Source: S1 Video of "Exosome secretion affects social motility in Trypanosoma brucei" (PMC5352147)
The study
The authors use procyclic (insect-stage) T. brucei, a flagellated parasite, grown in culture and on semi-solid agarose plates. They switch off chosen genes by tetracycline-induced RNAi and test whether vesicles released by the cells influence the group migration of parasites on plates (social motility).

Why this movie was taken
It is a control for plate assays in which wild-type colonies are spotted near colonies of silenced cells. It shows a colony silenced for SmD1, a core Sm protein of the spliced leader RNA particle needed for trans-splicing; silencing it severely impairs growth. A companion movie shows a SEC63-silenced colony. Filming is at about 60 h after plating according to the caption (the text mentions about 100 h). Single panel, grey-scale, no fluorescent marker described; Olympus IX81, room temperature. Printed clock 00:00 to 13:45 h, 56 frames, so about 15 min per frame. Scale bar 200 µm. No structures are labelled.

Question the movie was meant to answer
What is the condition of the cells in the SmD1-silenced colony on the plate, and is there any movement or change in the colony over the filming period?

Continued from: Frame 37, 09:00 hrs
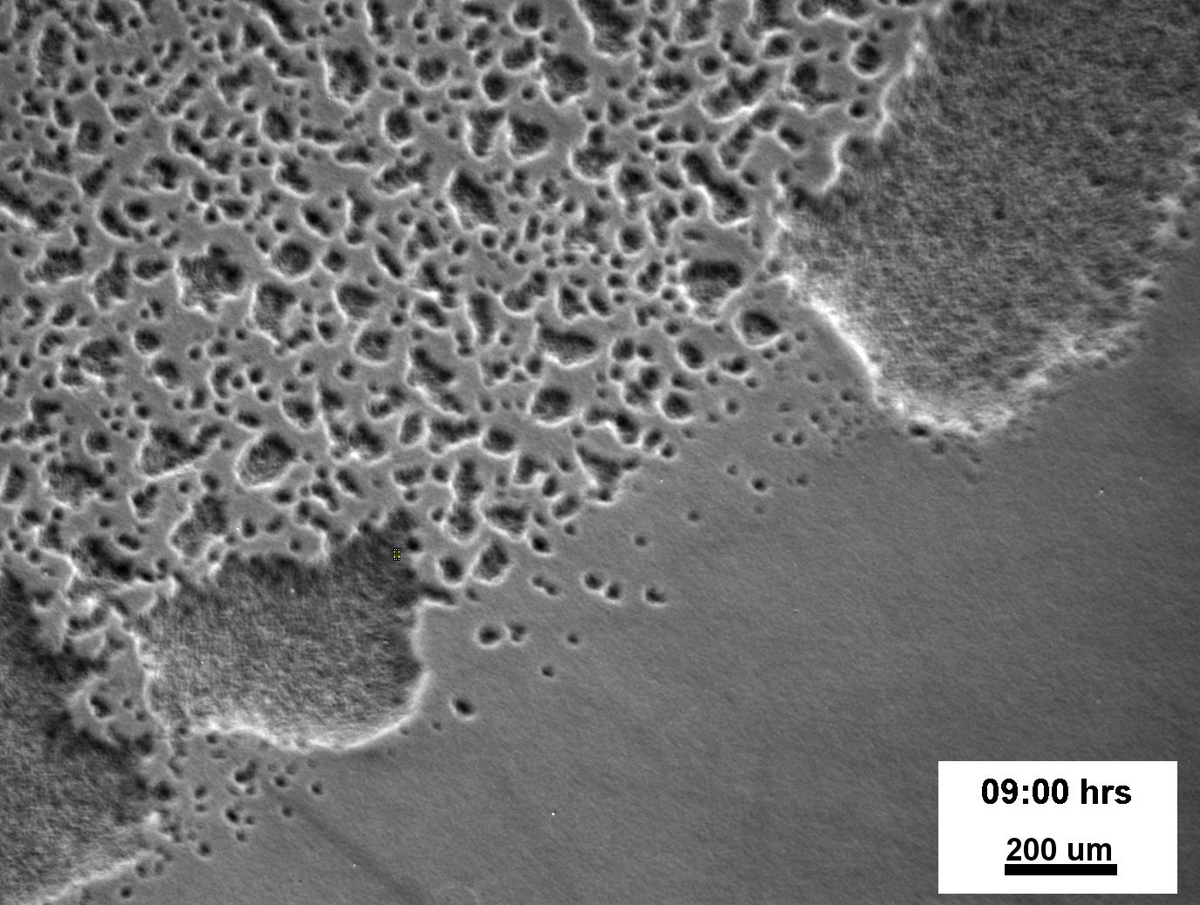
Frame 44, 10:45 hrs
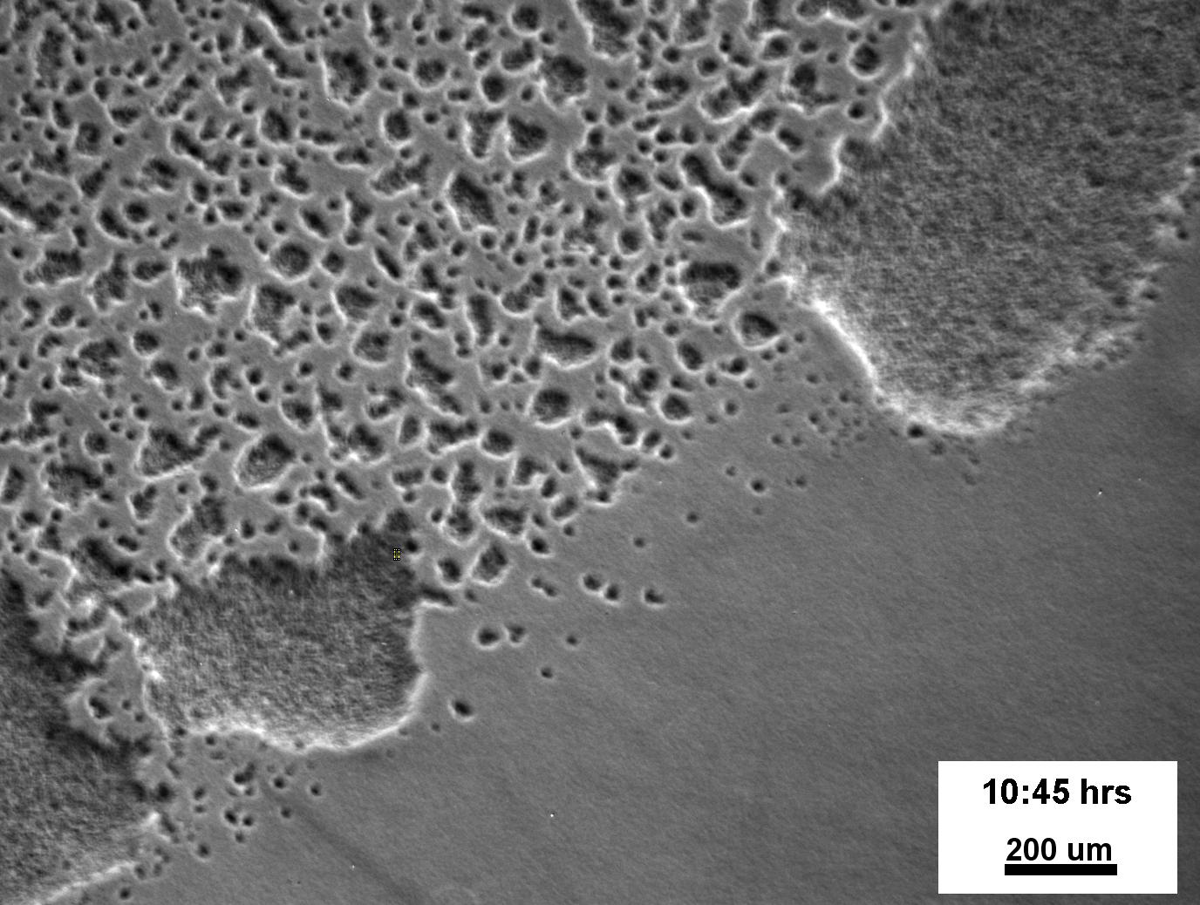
The silenced colony stays stalled, though its larger lobe changes in two places. Between 09:30 and 09:45 the small dark spot that had held its place inside the lobe for hours all but vanishes, leaving only a faint streak. It was therefore not a fixed mark on the agarose: probably a depression in the cell layer that filled, or a clump that dispersed. On the far side of the same lobe, the pit that filled at about 06:15 forms again at the same point, darkening gradually to 10:45. The layer there probably thins repeatedly over one pinned spot. Both fronts still hold to within about one cell length once the shared drift is discounted.

In the restless cluster near the larger lobe, one of a pair of pockets shrinks abruptly between 10:30 and 10:45, and another pocket elsewhere slumps between 10:00 and 10:15. The small pockets lose about another 5% of their size, and the droplets beyond the margin shrink too, so drying continues.

The lobe interiors now change less from frame to frame than in the first hours, although the picture has not lost sharpness. Residual movement is probably waning as SmD1 loss limits new mRNA, but it has not stopped, especially at the rims.

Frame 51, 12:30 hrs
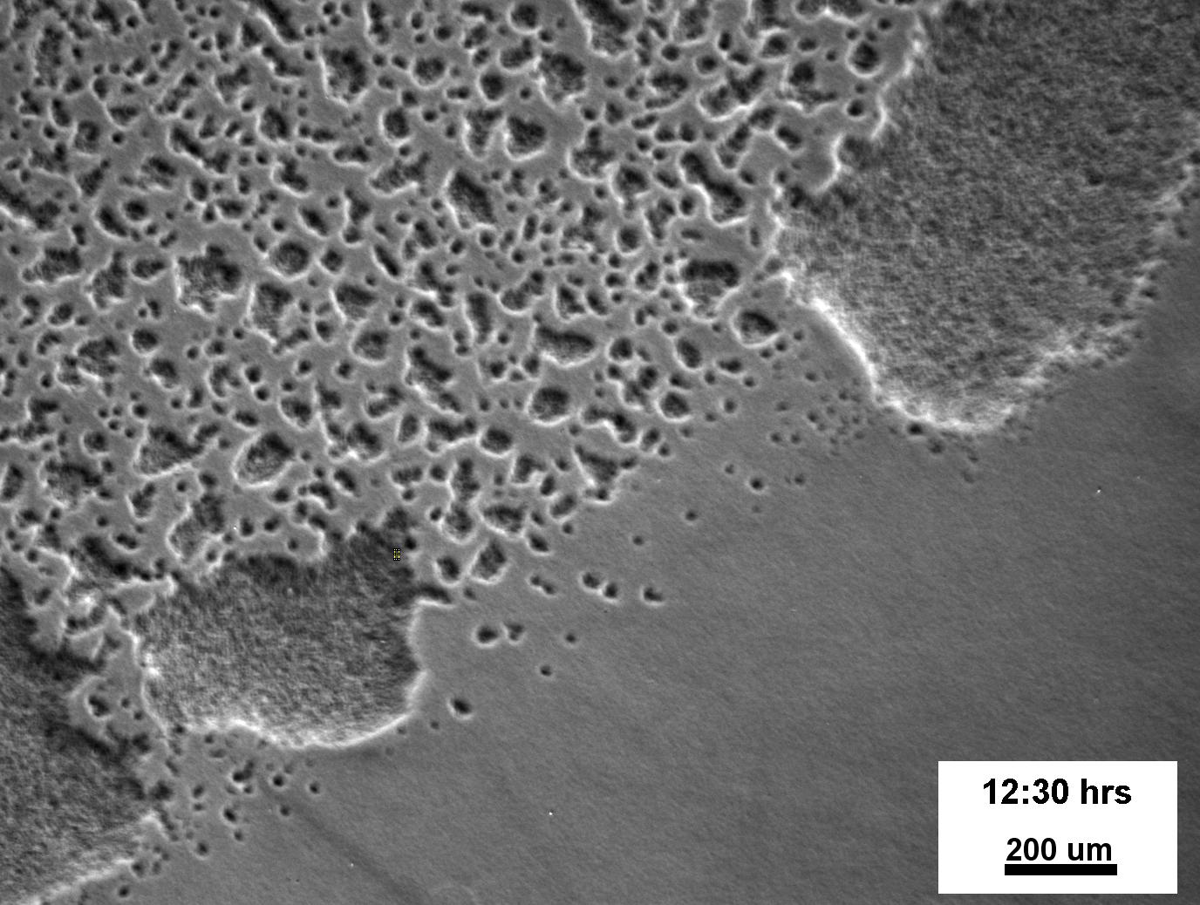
The silenced colony remains stalled over these 105 minutes, with no collective outward movement and no lasting change at its rim. Once the small shared drift is discounted, both lobe fronts hold to within about a cell length. The larger lobe's far side stays scalloped with its re-formed pit in place, and the smaller lobe keeps its ragged inner border. The cell pockets show no clear merging, division or growth. Their shrinkage continues slowly, and one small pocket loses much of its area in a single step between 12:15 and 12:30.

This persistence over 12.5 hours makes a brief pause between bursts of migration less likely. It fits a population whose growth and coordinated motility have probably failed as SmD1 loss limits trans-splicing and new protein production. Inside the lobes about nine-tenths of the grain pattern is carried over from 10:45, more than over similar intervals early on, so the packed cells are nearly motionless. The two restless pocket clusters, by contrast, are as active as before, and the rims still change faster than the interiors. The population is probably mixed: a largely inert or jammed mass, with a minority of cells that still move but do not migrate together.

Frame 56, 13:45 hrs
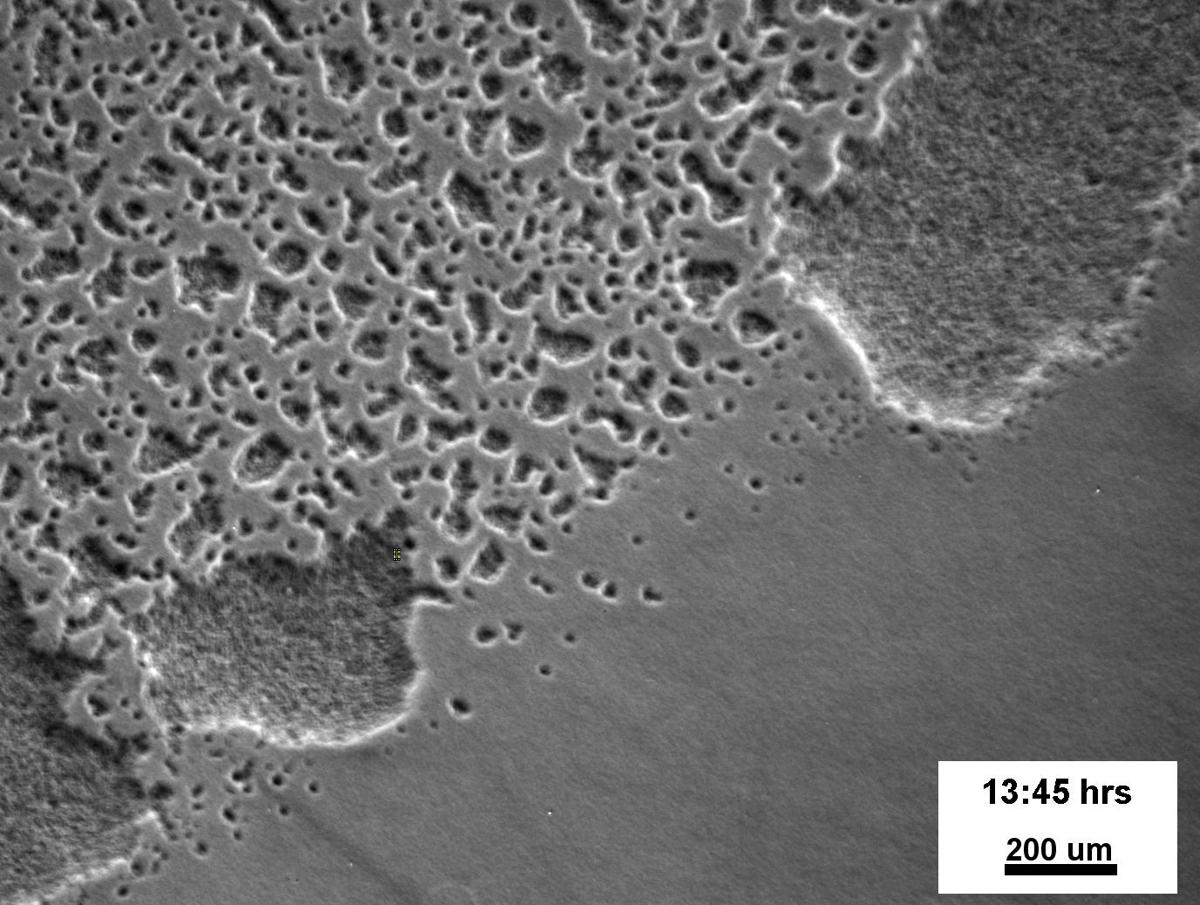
The silenced colony ends the recording as it has behaved throughout: stalled, with no collective migration. Over these last 75 minutes both lobes hold their fronts, the far side of the larger lobe stays scalloped, and the pockets keep their places and neighbours. The droplets beyond the margin barely change, but dark pocket area as a whole falls by another 1 to 2%, so slow drying has not stopped.

Most of the lobe grain now persists, and a dark spot near the far side of the larger lobe stays put. The smaller, continuing change is concentrated at the lobe rims and in two small pocket clusters, and is well above that on bare agarose or in equally contrasted neighbouring pockets. Image noise would not pick out those places, so it probably marks cells that still move locally without bulk flow.

Across 13:45 hours the colony makes no advance, and its free edges creep inward by up to about 15 µm, less than a cell length. SmD1 loss has probably limited new mRNA enough to stop growth and coordinated advance, leaving most cells still and a minority active. Without the same line left uninduced, the movie shows this arrest but not its cause, and the still cells could be dead or merely immobile.

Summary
The colony is a population of procyclic *T. brucei* depleted of SmD1, which they need to trans-splice spliced leader onto their mRNAs. Healthy procyclics on plates swim together in surface fluid and push out projections; in the companion wild-type movie a front advances at roughly 90 µm per hour. This colony forms no new projection in 13:45 h. Its cells appear to occupy broad lobes, with hundreds of separate pockets behind them and a few isolated droplets beyond the margin. Both lobe fronts stay within about a cell length of their starting places, and where they move they creep inward. On the larger lobe's far rim a pit deepens until 06:00, fills by 06:30 and re-forms at the same point by 10:45.

Most packed cells hardly move: about 90% of the lobe grain pattern persists across 15 minutes. A smaller, real change continues, strongest at the lobe rims and in two small pocket clusters, and it declines inside the lobes. Meanwhile the pockets shrink steadily, the smallest by about a fifth and larger ones by 10 to 15%, often with sudden slips. The colony is arrested and slowly drying, with a minority of cells probably still moving.

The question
Partly answered. Movement of the colony is answered clearly for this field: there is no outward migration, new projection or expansion at any time. The changes are local rim adjustments (03:30–10:45), abrupt pocket slips (for example 02:00, 08:15, 08:45) and steady pocket shrinkage.

The condition of the cells is answered only indirectly. The SEC63-silenced companion also fails to advance, yet its lobe grain is replaced completely every 15 minutes. A stalled front therefore does not mean dead cells, and these SmD1 lobes are far quieter than that living comparison. The residual activity at rims and in two clusters suggests that some cells are alive. The still majority could be dead, jammed or too weak to travel; no frame resolves single cells and no viability marker is described. Earlier work reports that SmD1-silenced cells die without exposing phosphatidylserine, an apoptotic sign (PMC2809764). Without the same line uninduced, the arrest cannot be assigned to SmD1 loss.

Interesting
1. Two pocket clusters, about 50 to 150 µm across, keep changing while hundreds of neighbours with equal contrast do not. Surviving motile cells are the likeliest cause, perhaps cells with weaker silencing. Confidence is high in the pattern, moderate in the cause. Video-rate imaging with a live/dead dye and single-cell SmD1 mRNA staining would test this.

2. The pockets shrink steadily and often change in single 15-minute steps after hours of stillness. Drying from edges pinned to the agarose would do both. Similar, equally inert pockets lie behind the lobes of the SEC63 colony, so they are not peculiar to SmD1 loss. Confidence is moderate. Humidity control and cell-free medium droplets would test it.

3. Change inside the lobes falls by about a third over the recording although sharpness holds, and rims stay the most active. Cells may be losing motility as proteins run out, or a drying layer may be jamming them. Confidence is moderate in the decline, low in its cause. Rewetting the plate, and replating cells in liquid with and without tetracycline, would separate these.

